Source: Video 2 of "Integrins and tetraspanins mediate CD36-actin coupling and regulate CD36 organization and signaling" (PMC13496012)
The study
The authors ask what links CD36, a receptor with very short intracellular domains, to the actin layer under the plasma membrane. They compare normal (WT) CD36 with a point mutant, G12V, altered in a GXXXG motif of its N-terminal transmembrane helix, in cultured human microvascular endothelial (TIME) cells.

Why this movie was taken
It is the actin channel of a two-channel live recording in which single CD36 molecules were imaged at the same time (shown in a separate video; CD36 is not visible here). Cells stably express low levels of mNeonGreen-actin, so cortical actin appears as separate bright speckles (greyscale) under TIRF microscopy. Left: cell expressing Halo-tagged CD36 WT; right: cell expressing Halo-tagged CD36 G12V. 11 frames, 5 s apart, 0 to 50 s (clock printed). Each panel is a 16.2 × 16.2 µm crop; no scale bar.

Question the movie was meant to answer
How are cortical actin speckles distributed, and how do they move, appear or disappear over time in cells expressing each form of CD36?

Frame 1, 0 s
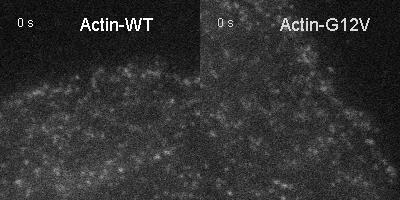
Each endothelial cell supports its plasma membrane with a thin cortex of actin filaments that are continually assembled, cross-linked, pulled by myosin and taken apart. Only a small share of the actin carries mNeonGreen, so a speckle marks a spot where a few labelled subunits are held in filaments long enough to register, while fast-diffusing monomers probably add to the haze between speckles. In speckle imaging generally, an appearing speckle reports assembly, a moving one reports filament transport, and a vanishing one reports disassembly, although bleaching or leaving the thin TIRF layer looks the same. CD36 has little cytoplasmic sequence with which to grip actin directly, so the experiment asks whether its transmembrane GXXXG motif, altered in G12V, matters for that coupling; this channel supplies only the actin half.

At the start, both cells have a discontinuous, punctate cortex under the adherent membrane. Speckles cluster along each free margin, consistent with filament-rich edges, and scatter through the interior. In the WT cell, some interior speckles line up roughly parallel to the margin, perhaps along a bundle; the G12V cell has a shorter such row. The two cortices look broadly alike, and one still frame says nothing yet about turnover or flow.

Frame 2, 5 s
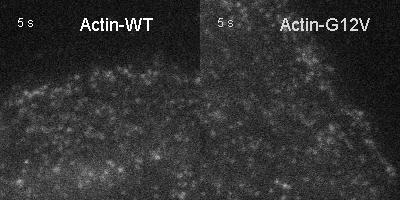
Both cortices mix longer-held filament sites with short-lived ones. In the WT cell, several interior speckles keep their place, including one of the bright pair in the row, while its partner fades into the background, as does an isolated speckle nearer the margin. The G12V cell likewise keeps its short interior row and the bright spot low on its margin, while a loose cluster of speckles brightens about 2.5 µm inside that margin, consistent with local assembly or capture. The persistent spots probably mark labelled actin in anchored or cross-linked filaments. The lost ones could reflect disassembly, bleaching or movement out of the TIRF layer, and noise makes single faint changes unreliable.

Persistent speckles shift by no more than about 0.1–0.2 µm, so there is no sign of fast flow at those sites, though 5 s gaps could hide quicker movement elsewhere. Signal along both margins is redistributed without clear advance or retraction; in the G12V cell a thin streak now runs along the edge, perhaps a filament bundle. No clear WT–G12V difference is visible yet.

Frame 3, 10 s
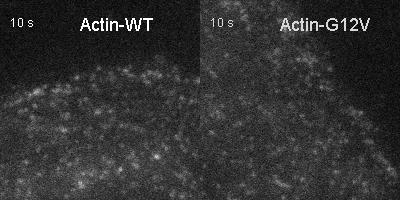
Both cortices are gaining filament sites as well as losing them, so bleaching alone cannot explain the changes. In the WT interior, speckles brighten or appear where there was little signal 5 s earlier, one midway between the margin and the interior row and another deeper in the cell, while others fade. The gains probably reflect local assembly or capture of labelled actin, although entry into the TIRF layer would look similar. Two bright WT speckles hold their places to within about 0.1 µm, so stable and changing sites lie within a few micrometres of each other.

In the G12V cell, the short interior row now reads as a streak about 1 µm long, perhaps labelled subunits along one small bundle, while the loose cluster inside the margin dims. Signal at one end of the WT margin also lines up into a streak, consistent with an edge bundle. Neither edge clearly advances or retracts, and turnover is visible with both CD36 forms.

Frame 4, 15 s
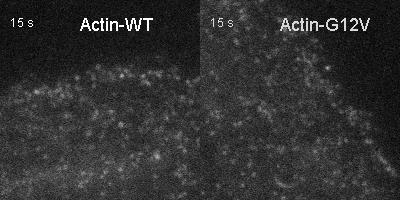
The cortex keeps replacing filament sites around a few durable ones, in both cells. In the WT interior, the brightest speckle stays within about 0.1 µm of its 10 s position, so labelled actin there has now been held through another interval, probably in anchored or cross-linked filaments. About 4 µm away, a faint spot brightens into a distinct speckle, while one between it and the margin dims and a deep one fades, consistent with local assembly and loss. The WT edge streak breaks into separate speckles, which weakens my earlier reading of it as a bundle.

In the G12V cell, the edge streak instead sharpens into a line nearly 2 µm long, strengthening the case for a bundle there. The short interior streak now looks curved, perhaps a thin bundle bending or labelled actin appearing along a neighbouring filament. A speckle at the margin and a small interior cluster also brighten. Neither edge clearly moves, and one cell of each type cannot tie these streak differences to CD36.

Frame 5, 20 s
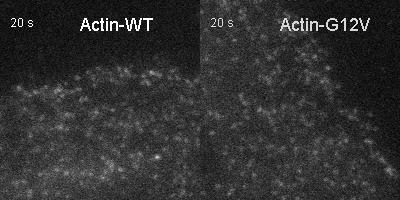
The cortex keeps a few filament sites while replacing others within seconds. In the WT interior, the brightest speckle again stays within about 0.1 µm, so its labelled actin is probably still held in anchored or cross-linked filaments. The speckle that brightened about 4 µm away at 15 s has already sunk almost to background, so it stood out for less than about 10 s. That could reflect rapid disassembly, though bleaching or leaving the TIRF layer would look the same. Deeper in, a small cluster brightens beside a speckle that holds its place, suggesting local assembly or capture.

In the G12V cell, the curved interior streak loses its outline and leaves about one spot, weakening my reading of a bending bundle. The edge line becomes beaded, with its brightest speckle at one end. A bundle could remain there with uneven, sparse labelling, but is now less certain. Both margins redistribute actin without clear advance or retraction, and no WT–G12V difference stands out.

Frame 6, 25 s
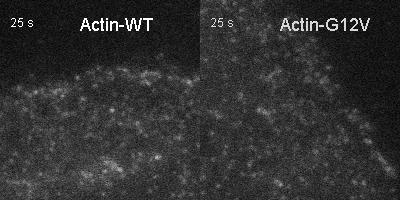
Both cortices now show labelled actin gathering into short linear arrays as nearby speckles fade. In the WT cell, the deep cluster that brightened at 20 s extends into an oblique streak about 1.5 µm long, its inner end near the speckle that had held its place. This probably reflects labelled subunits assembling or being captured along a small bundle, although neighbouring speckles could merge optically or a filament could settle into the TIRF layer. Nearer the margin, a faint WT speckle brightens in place, favouring local gain over transport, while several speckles on the same side of the cell dim. The long-lived bright speckle persists but is weaker.

In the G12V cell, the beaded edge signal again forms a line about 2 µm long in the same place. My 20 s doubt was too strong: an unevenly labelled, lasting bundle now fits better. The interior row also recovers a short streak. Neither margin clearly moves, and streaks in both cells give no evident CD36-dependent difference.

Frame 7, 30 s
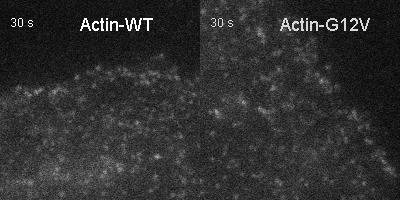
The WT cortex loses much of the array it had just formed, while the G12V cortex gains several filament sites. The deep WT streak breaks down within 5 s, leaving mainly a weakened speckle at its inner end. It was therefore either a brief filament assembly or a chance alignment of neighbouring sites, and my 25 s case for a small bundle is weaker. The WT speckle that brightened nearer the margin at 25 s also falls back to a faint trace, with no obvious displaced partner, so that site stood out for less than about 10 s. The long-lived bright speckle in the interior row does not share this loss and keeps both its brightness and its place within about 0.1 µm. Diffuse signal falls slightly at the old streak and rises several micrometres farther along the row, so the cell did not simply drop out of focus, and the haze cannot be traced to subunits released from the streak.

In the G12V interior, two speckles brighten almost in place and another appears deeper along the cell, favouring local assembly or capture over transport. The edge line becomes beaded again along the same path, still compatible with an unevenly labelled bundle. Neither margin clearly moves, and this opposite balance over one interval does not establish a CD36 effect.

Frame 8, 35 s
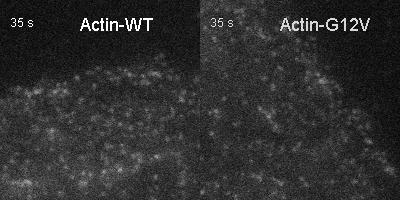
The two cortices partly swap roles: the WT cortex rebuilds discrete filament sites, while the G12V cortex drops some and concentrates labelled actin elsewhere. In the WT interior, speckles re-emerge along the deep row, and others brighten nearer the margin. Local assembly or capture would explain this, but so would the cortex settling back into the TIRF layer, so part of the 30 s loss may have been axial rather than disassembly. The long-lived bright speckle loses about a quarter of its brightness but stays within about 0.1 µm. A second durable speckle, about 3 µm along the row, keeps both its brightness and its place, so the dimming is local. The neighbours of these two sites now form a loose row, too uneven to call a bundle.

In the G12V interior, one bright speckle vanishes and another weakens, with no clear displaced partners. Beside them, a short spot becomes an oblique streak about 2 µm long, perhaps labelled actin added or captured along a small bundle, or neighbouring sites aligned by chance. Several edge speckles hold position, and neither margin clearly moves. This reversal argues against reading the 30 s imbalance as a CD36 effect.

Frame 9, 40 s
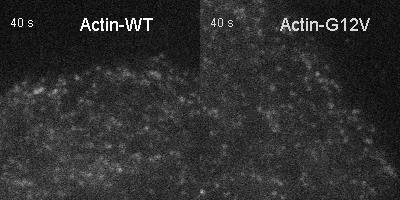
The WT cortex again loses discrete filament sites, and its brightest durable site weakens sharply. The long-lived bright speckle drops by about a third and spreads into a wider, uneven spot at the same place. The second durable speckle stays within about 0.1 µm with little loss and is now the most prominent in the interior. Two of its neighbours on the deeper side of the row sink towards background. Diffuse signal does not rise around them, so disassembly or bleaching, or filaments lifting out of the TIRF layer, fits better than speckles blurring into brighter haze. A speckle about 2 µm away sharpens in place, and labelled actin at one margin site concentrates into a patch just under 1 µm long as its neighbours weaken. These simultaneous gains suggest local remodelling rather than a uniform loss of focus.

In the G12V cell, the oblique interior streak dims into separate spots along roughly the same path, so a lasting bundle is doubtful, while a nearby speckle keeps its place. At the margin, one cluster spreads into a row of speckles, and farther along a bright spot is drawn into a faint streak about 2 µm long, perhaps actin labelled along an edge bundle. Neither margin clearly moves, and retention beside rapid change remains common to both cells.

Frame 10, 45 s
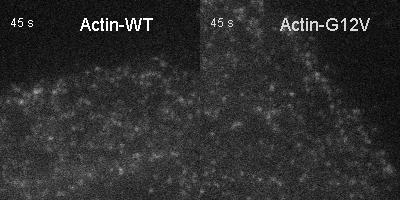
Along the WT row, some filament sites outlast their own fluctuations while others do not return. The two durable speckles keep their places to within about 0.1–0.2 µm, and neighbours on the side toward the brighter one remain in nearly the same positions, so those filaments have probably stayed anchored. On the deeper side, one speckle lost at 40 s is still missing, which supports disassembly or bleaching there rather than brief blurring. Elsewhere in the WT interior, a speckle that stood out at 40 s fades and another stands about 0.8 µm away. Loss and separate assembly fit the still neighbours better than transport, though a 5 s gap cannot exclude it. A further speckle brightens nearer one margin cluster.

In the G12V interior, labelled actin gathers into a new oblique streak just under 1 µm long, while a deep bright speckle fades and several others hold position. Actin signal in a zone about 2–3 µm behind the G12V margin falls by nearly a fifth in this interval, far more than deeper in the cell. This extends a decline since the cluster there brightened at 5 s, so the zone is probably losing filaments or lifting from the TIRF layer, beyond ordinary bleaching. The lower edge streak shrinks mainly to one spot, weakening the case for a lasting bundle there. Neither margin clearly moves, and both cells still combine retention with turnover.

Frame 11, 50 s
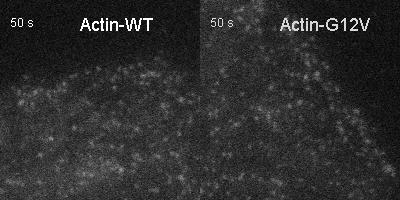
Both cortices end the recording still exchanging filament sites around retained ones. In the WT cell, the second durable speckle stays within about 0.1 µm and keeps its contrast although haze rises on its deeper side, perhaps from released subunits or actin lying slightly above the cortex. The formerly brightest speckle also persists in place, at about half its early brightness. Another interior speckle holds its position, while a new one appears about 1.5 µm away with no obvious displaced source, favouring local assembly or capture. Two bright margin clusters lose signal, but a neighbouring margin site persists, so the loss is local.

In the G12V cell, the short oblique streak loosens into separate spots within 5 s, so a lasting bundle is unlikely there. Other interior speckles fade or appear, and speckles along the lower margin stand out as a row ending in a retained bright spot. The zone about 2–3 µm behind the margin stays depleted, with roughly 30% less actin signal than at the start, against about 10% less deeper in the cell.

Over 50 s, neither margin clearly advances or retracts, and there is no fast flow. The G12V speckle pattern does creep slightly, about 0.05 µm in 20 s and a little more near its upper margin, which could be slow cortical flow but is too small to separate from stage drift. Retention beside rapid turnover occurs with both CD36 forms; whether G12V alters coupling requires the CD36 channel and more cells.

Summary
Under the adherent membrane of both endothelial cells, a thin actin cortex keeps a few filament sites in place while most others come and go around them. Sparse mNeonGreen-actin shows this as speckles, denser along the free margins (about 0.6–0.75 per µm²) than inside (about 0.4–0.45 per µm²). By 10 s sites were appearing as well as fading, so bleaching alone cannot explain the change. In the WT cell, two speckles about 3 µm apart in the interior row kept their places to 50 s. The brighter one dimmed from 35 s and ended at about half its early brightness; the other held fairly steady. A WT speckle nearer the margin, by contrast, flared at 25 s and was faint again by 30 s, and a WT streak formed by 25 s and was gone by 30 s. In the G12V cell, an edge line about 2 µm long was clearest at 15 and 25 s and was mainly separate spots by 50 s, while an interior site and several edge sites persisted. A zone about 2–3 µm behind the G12V margin brightened at 5 s, then lost roughly 30% of its starting signal by 45–50 s. Neither margin clearly advanced or retracted, and no fast flow was seen.

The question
The movie answers this partly. With both CD36 forms, actin speckles are scattered through the interior and enriched along the margin. Of speckles appearing after 0 s, about half are detected in one frame only and about three quarters in one or two, in both cells, although noise near the detection limit shortens these lifetimes. Only four or five speckles per cell can be followed through all 11 frames, staying within about 0.1–0.2 µm. Gains and losses mostly occur in place and roughly balance, although 5 s sampling could hide faster movement, and apparent losses include bleaching or leaving the TIRF layer. Speckle density and turnover are similar in the two cells. The depleted zone and a slight creep of the pattern appear mainly in the G12V cell, but one cell of each type cannot tie them to the mutation. CD36 coupling cannot be judged without the CD36 channel.

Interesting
1. Some sites seem to regain actin after dimming. Positions that lost their speckle regained one within the next three frames in about a fifth of cases, against about 5% at nearby comparison positions, in both cells. A lasting adhesion or nucleator could re-seed filaments there; in NRK cells, small cortical actin clusters depend on continual Arp2/3 activity (PMC5708734). Confidence is moderate for the recurrence and low for the cause, since a dim speckle flickering near the detection limit or moving axially could mimic it. Test with faster imaging and an adhesion or Arp2/3 marker.

2. The G12V edge line kept one path while changing from smooth to beaded (15 to 40 s), suggesting an unevenly labelled bundle under a steady edge. Confidence is moderate for a bundle and low for any link to G12V, since edge shape may matter more. Test with a second filament label and many matched edges.

3. The G12V cortex loses actin behind its margin (5 to 50 s), while its pattern shifts by about 0.05 µm in 20 s, up to about 0.08 µm near the upper margin. Slow cortical flow with net disassembly, or the cortex lifting from the glass, could explain both. Confidence is moderate for the loss and low for flow, since stage drift could contribute. Test with fiducial beads, a membrane marker and more cells of each type.

